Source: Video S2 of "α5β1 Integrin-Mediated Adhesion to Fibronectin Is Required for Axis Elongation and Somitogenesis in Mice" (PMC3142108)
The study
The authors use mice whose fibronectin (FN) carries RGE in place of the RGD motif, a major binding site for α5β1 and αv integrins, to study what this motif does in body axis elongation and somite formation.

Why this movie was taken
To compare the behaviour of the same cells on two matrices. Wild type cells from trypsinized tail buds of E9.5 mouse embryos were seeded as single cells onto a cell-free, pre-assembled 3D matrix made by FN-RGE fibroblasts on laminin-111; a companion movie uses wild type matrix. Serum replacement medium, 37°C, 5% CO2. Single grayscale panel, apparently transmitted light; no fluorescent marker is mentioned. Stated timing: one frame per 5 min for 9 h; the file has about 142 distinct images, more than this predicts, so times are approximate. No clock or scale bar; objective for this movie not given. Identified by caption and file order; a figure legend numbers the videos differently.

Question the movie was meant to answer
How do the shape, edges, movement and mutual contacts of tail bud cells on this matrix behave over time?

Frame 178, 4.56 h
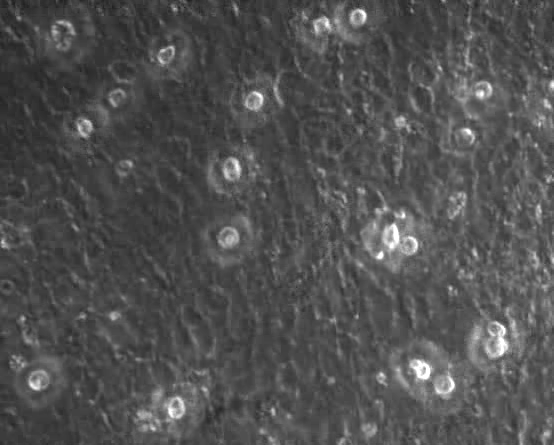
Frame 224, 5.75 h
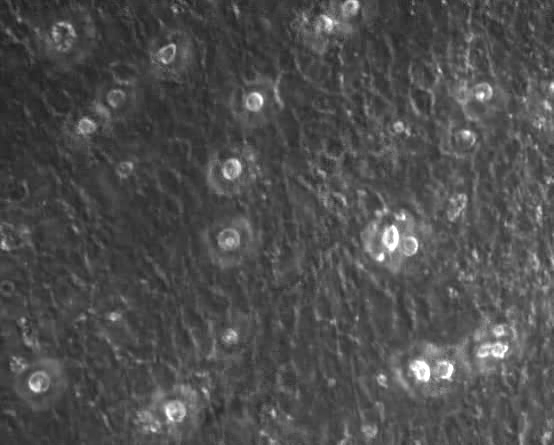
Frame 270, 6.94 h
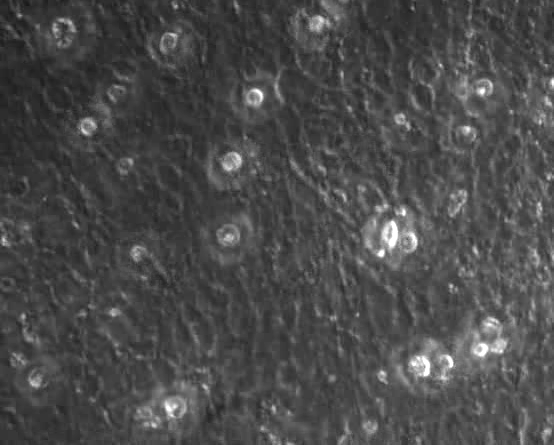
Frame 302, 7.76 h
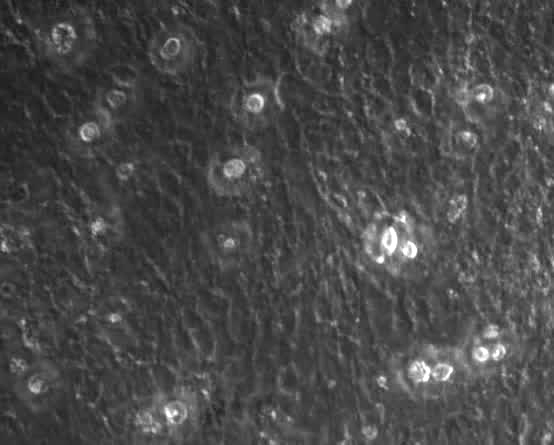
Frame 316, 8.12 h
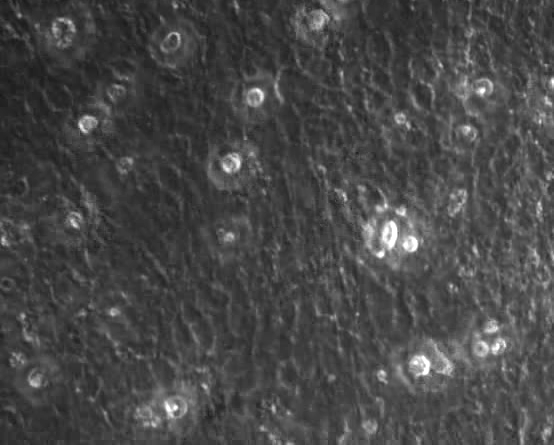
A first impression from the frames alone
The long thin process seems to extend, collapse to a granular patch and re-extend, rather than simply persist. Frames: a straight edge is visible at 5.39-5.65 h, but at 5.13 and 5.75 h the same place looks mainly like a compact granular patch. A long band is clear at 6.68-7.19 h, granular and short at 7.45 h, present again on a somewhat steeper path at 7.71-7.97 h, and gone at 8.12 h. The notes describe one lasting edge. Inference: the cell can make long protrusions without RGD but cannot keep their tips anchored, so contraction repeatedly reels them in. That would place the RGD requirement at adhesion maturation rather than protrusion. Small focus changes could also make a low-contrast edge come and go.

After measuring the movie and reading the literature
Thin cell edge shifts but does not collapse
On mutant fibronectin matrix, one very thin cell keeps the core of a straight edge in view for over three hours while its outer tip moves out and back twice; the apparent collapses come from a faint edge crossing specks that were already there, and a cell on normal matrix also extends and withdraws its arms.

What cannot be tested comes first. The proposed cause, failure to anchor tips without RGD, needs adhesion and actin markers and many cells. This movie has neither: I followed one cell in one RGE movie. The test that could be run, comparison with wild type matrix, came out against that cause.

The finding says a thin process collapses to a granular patch and re-extends. In raw frames the edge is faint and crosses bright specks. After registration and subtraction of the scene before the edge existed, it stands out as a band. A ridge tracker finds its core unbroken in 45 of 45 distinct images from 4.6 to 8.0 h at thresholds 8 and 12, and 44 of 45 at 18. With a second, late background the counts are 45, 44 and 32 of 45, so the strictest case is less clean. The tracker gives 0 of 21 and 0 of 9 at threshold 12 in epochs without the band. The band is present at all three claimed collapses. The patch is specks already there at 1-3 h and in Fig. 5E.

Part of the observation stands. The outer tip moves out about 19 px, back 21, out 46, back 49, re-advances slightly, and the band withdraws after 8.0 h. The turns hold with both backgrounds. Three measurements limit this. The faintest outer part disconnects near 7.2 h; the inner end also moves, so the first cycle is partly a shift of the whole band; and the inner end is cut off near the bright pair. Static regions show no focus change at those times.

On wild type matrix, two measured arms of one cell also extend, shorten and re-extend: one reaches 45, 29, 79 then 19 px, the other 49, 21, 53 then 0. A third arm, on another cell, was unmeasurable. So withdrawal does not require loss of RGD. Rates were not compared.

That the band is a margin of the former central cell is inferred from timing; a process from the pair or a leftover fibroblast remains possible.

The paper says lamellipodia on RGE rarely regress; its 1 h and 9 h snapshots include this site but miss the episode. Protrusion-retraction cycles are known in fibroblasts on fibronectin. What is new is one tip track, an exception to the circular shape. Verdict: tip movement seen in one cell, collapse refuted, cause untested, low interest.

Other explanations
1. RGD-dependent failure to anchor tips (about 6%). For: real withdrawals on RGE. Against: 2 of 2 measured wild type arms also withdraw; the paper says RGE lamellipodia rarely regress. Needs LifeAct and paxillin imaging and many cells; cannot be run here. 2. Full collapse and re-extension (under 3%). Against: core present at 5.13, 5.75 and 7.45 h; 0 of 3 collapses. 3. Tip movement from focus, jitter or compression (about 5%). For: faint edge, MPEG blocks, up to about 3 px vertical jitter. Against: static regions unchanged, same turning points with two backgrounds, excursions of 19-49 px. 4. Identity: a process of the central pair, another cell or a leftover fibroblast rather than the former central cell (about 20%, compatible with the best explanation). For: inner end meets the pair and the final withdrawal goes toward it. Cannot be settled without a label.

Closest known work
Nearest: PMC3142108 (opened), same movie: general regression on wild type, rare on RGE; this cell not tracked. PMC4167701 (opened in passages): fibroblast lamellipodia on fibronectin cycle between protrusion and retraction, linked to adhesion maturation; there about 30 s and 1 um, here about 0.5-1 h and a whole margin. PMC3086868 (opened in passages): keratocytes at low adhesion strength are small and round with more variable protrusion and retraction; different cell and substrate. PMC7737702 (opened, correction notice only): spreading of integrin-deficient fibroblasts on purified FN-RGE; no process dynamics. PMC7407199 (search opening only). What is left as new: only the tip track of one tail bud cell on FN-RGE matrix, an exception to 'circular, rarely regressing'. Four searches found no such track.

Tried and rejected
Raw frames alone: specks hide the edge. Max-projection kymograph can jump between specks, so continuity was retested with a ridge tracker and two backgrounds. First null boxes and first focus region were contaminated by cells and replaced; region B of a check contains moving cells and was not used. Static boxes reach 10-19 at the 99th percentile, so amplitude thresholds alone do not exclude specks; the 0 of 21 and 0 of 9 control epochs do that. Wild type kymograph of a third arm failed (null 57.6, bright neighbour). Wild type used absolute difference from late frames in straight boxes, so rates are not compared between matrices. The 'base stays in place' argument was withdrawn. No micrometres given: the movie has no scale.

